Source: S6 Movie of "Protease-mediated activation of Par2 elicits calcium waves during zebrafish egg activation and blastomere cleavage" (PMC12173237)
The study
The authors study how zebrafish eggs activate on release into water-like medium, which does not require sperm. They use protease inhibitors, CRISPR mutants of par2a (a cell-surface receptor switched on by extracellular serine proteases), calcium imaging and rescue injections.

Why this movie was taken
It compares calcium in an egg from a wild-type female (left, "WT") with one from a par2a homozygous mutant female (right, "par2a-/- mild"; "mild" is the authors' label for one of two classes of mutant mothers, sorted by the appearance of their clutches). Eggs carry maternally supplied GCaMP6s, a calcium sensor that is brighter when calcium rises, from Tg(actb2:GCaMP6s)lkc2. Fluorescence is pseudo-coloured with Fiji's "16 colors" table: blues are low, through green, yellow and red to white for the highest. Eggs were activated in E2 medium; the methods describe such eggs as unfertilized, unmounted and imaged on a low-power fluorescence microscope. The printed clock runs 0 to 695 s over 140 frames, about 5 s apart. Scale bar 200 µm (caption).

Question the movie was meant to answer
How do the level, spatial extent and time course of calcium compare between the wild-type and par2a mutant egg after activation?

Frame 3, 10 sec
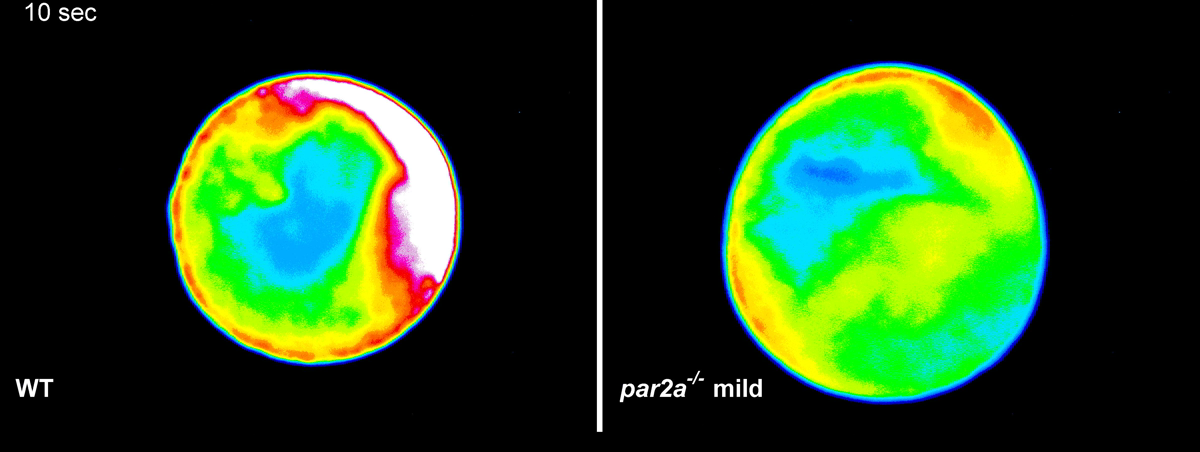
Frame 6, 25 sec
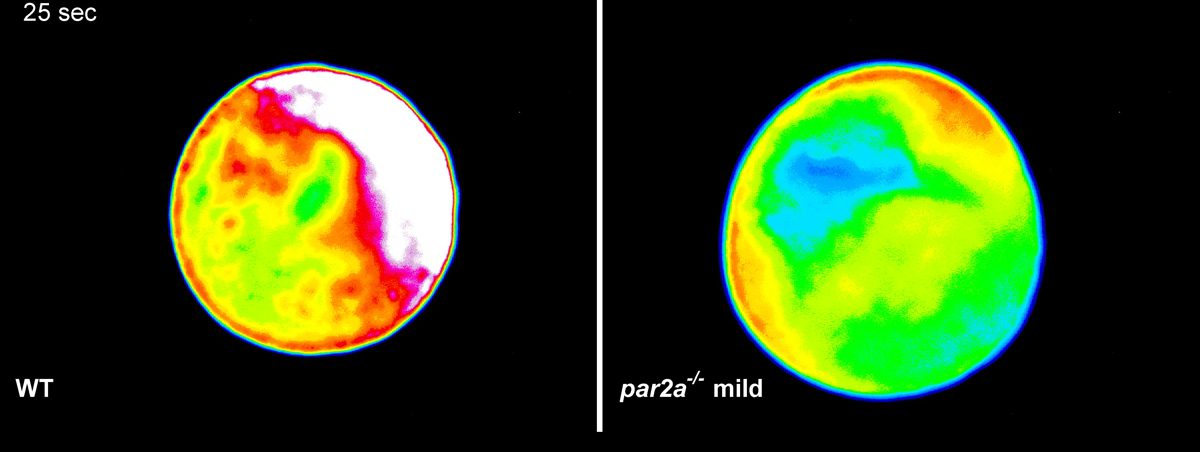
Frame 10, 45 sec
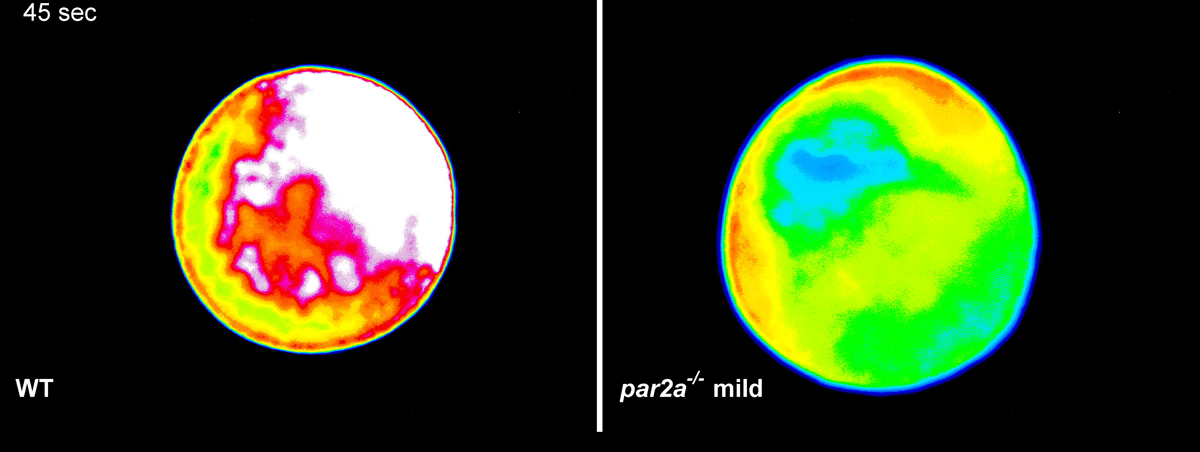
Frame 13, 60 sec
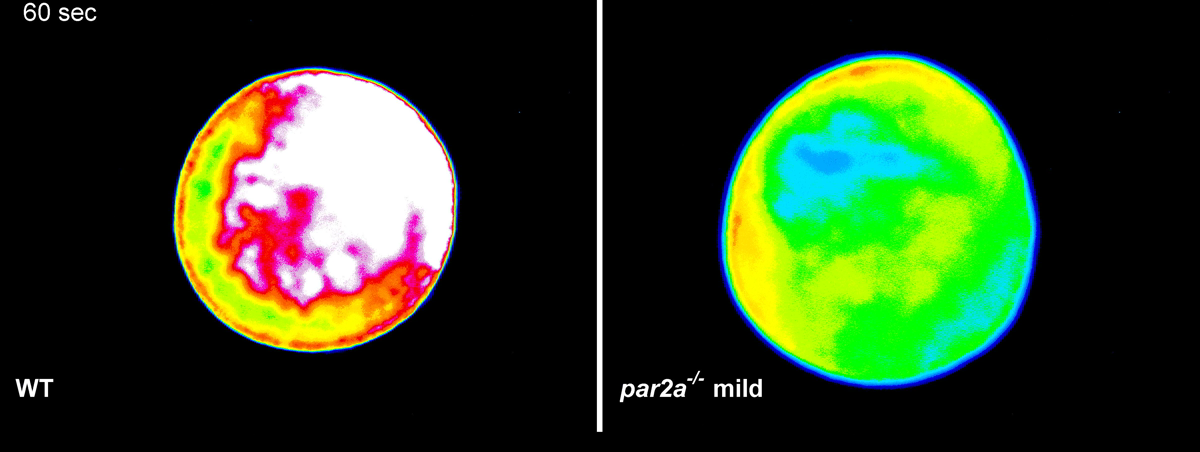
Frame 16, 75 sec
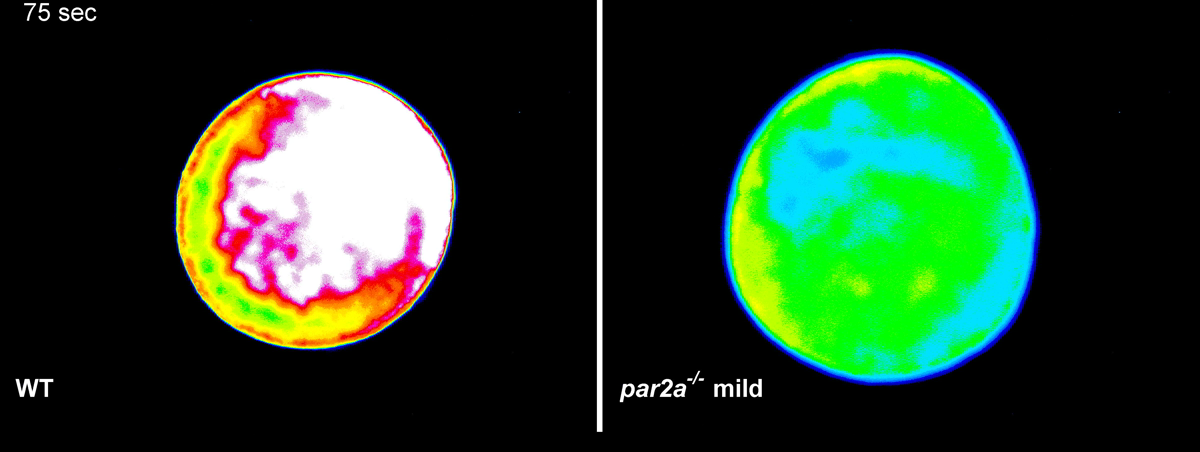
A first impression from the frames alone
Release is recruited around a peripheral ring before it fills the centre. Seen: a patch on the side away from the cap is already raised at 10-15 s; strong signal appears near the cap's upper end by 25 s, then along the far side at 35 s and on round toward the cap's lower end by 45-55 s. The central island fills last, mostly by 75-100 s. A single plane front crossing the face would not give this order. Inference: store-rich cytoplasm at the future scalloped border may act as a faster path, or a wave on the unseen far surface may show through near the margin.

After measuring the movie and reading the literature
Calcium closes in from the egg's edges
In one wild-type zebrafish egg the calcium rise surrounded a shrinking quiet patch on the visible face while small fixed spots lit up early near the edge of the later high-calcium area, a pattern that a wave wrapping round a sphere could largely produce and that a second measured wild-type egg did not show.

What the claim needs most cannot be done here: separating near surface, far surface and interior needs volumetric imaging. Of 3 wild-type eggs measured, 1 (this one) shows the edge-first pattern clearly, 1 (S2) weakly at the lowest level, and 1 (S7) shows the opposite.

In this egg a quiet region really is enclosed and shrinks. After converting colours to levels and re-centring the drifting egg, the below-yellow hole falls from about 23,700 to 870 px between 10 and 30 s, inside a contracting closed contour. One plane front fits poorly (34-51% of variance). On the side away from the cap the rim leads at first: 49% vs 9% of the core at level 12.5 by 40 s.

Two parts fail. Activation does not run one way from the cap's upper to lower end; both ends advance and meet (rho 0.93 two-ended, 0.08 one-way at yellow). And the order reverses: the core is ahead by 60 s at level 12.5 and by 70 s at near-white, where the display clips.

Geometry may explain most of the rest. A wave on a sphere converging on the camera side fits 53-74% of arrival times, and border distance then adds almost nothing on the far half. This is inference from one egg. Against it, the hidden origin is fitted; distance from the visible cap alone does as well at low levels; cap distance plus border depth does better on the far half (0.70 vs 0.34 at level 7); and the spherical fit explains only 15% there at level 12.5.

Small foci sit on top. Detected automatically, 12 of 15 at frame 7 and 13 of 17 at frame 8 lie within 20 px of the later scalloped border, against about 40% expected; frame 6 is borderline (10 of 16, p 0.053) and frame 9 weaker (15 of 24, p 0.02). They stay above depth-matched points to frame 21 and marginally to frame 40; a stricter rotated null is touched from frame 31. That argues against blurred far-side light. It does not show release-prone cytoplasm: thickness and sensor amount are uncontrolled, and the border comes from the same signal.

S7 also has foci ahead of its front, but fills its border late. S1, S3 and S10 were not usable or not measured.

Figs 1, 3, 5 and S1 Fig give single images and whole-egg traces, not filling order. The nearest paper opened, a primer, says the wave reaches the antipode within a minute. What remains new is the clustering of early foci in one egg, a minor lead; Lee 1999 could not be read.

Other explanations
(1) Store-rich cytoplasm at the border as a faster path, about 15%. For: rim leads core at first; foci cluster at the border (13 of 17 at frame 8); cap distance plus border depth fits well. Against: no gain over a spherical wave with the linear depth term; no one-way run; S7 border is late. Stores were not imaged. (2) Independent foci merging as the main cause, about 15%. For: fixed foci here, and foci ahead of the front in S7 at 5-20 s. Against: the low-level contour is one contracting loop. (3) Far-side or out-of-focus light, about 10% as main cause. For: wide-field, unmounted egg, rim already yellow at 0 s. Against, for the foci only: they are sharp and hold position, contrast vs depth-matched points 1.20 vs 0.35 at frame 8, 0.87 vs 0.43 at frame 13, 0.64 vs 0.44 at frame 21 (p 0.034), 0.63 vs 0.43 at frame 31 (p 0.054), 0.63 vs 0.39 at frame 40 (p 0.03). With a hand-picked set and rotated positions the excess is clear at frames 9-21 but touches the null maximum at frames 31 and 61. (4) Artefacts: clipping at white decides late order; thickness or sensor amount could make fixed bright spots; shrinkage (145 to 136 px) is mostly frames 8-20, after the hole closes; rolling in frames 1-6 not excluded.

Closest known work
Nearest opened: PMC12176225 (primer on this study): the zebrafish rise spreads as a wave and reaches the antipode within 1 minute, so convergence is ordinary; no filling order in passages read. PMC12173237 (source, opened): same movie, wave crossing within 1 min, no filling order. PMC4227238 (Xenopus review, opened): one wave animal to vegetal, about 10 microns/s. PMC6274931 opened, no match to the terms searched. What is left as new is small: in one egg, early foci cluster near the later scalloped border. Lee, Webb and Miller 1999 ('A wave of free cytosolic calcium traverses zebrafish eggs on activation') appears only as a reference and could not be read; it may already cover cortex-versus-centre behaviour.

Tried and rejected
One-way travel round the ring (rejected). Single plane front (poor fit). Border depth as extra predictor after a spherical wave (no gain). Border-first as a wild-type rule (opposite in S7). Foci as blurred far-side light (disfavoured). Shrinkage as cause (mostly too late). First focus list was hand-picked, so it was replaced by automatic detection.

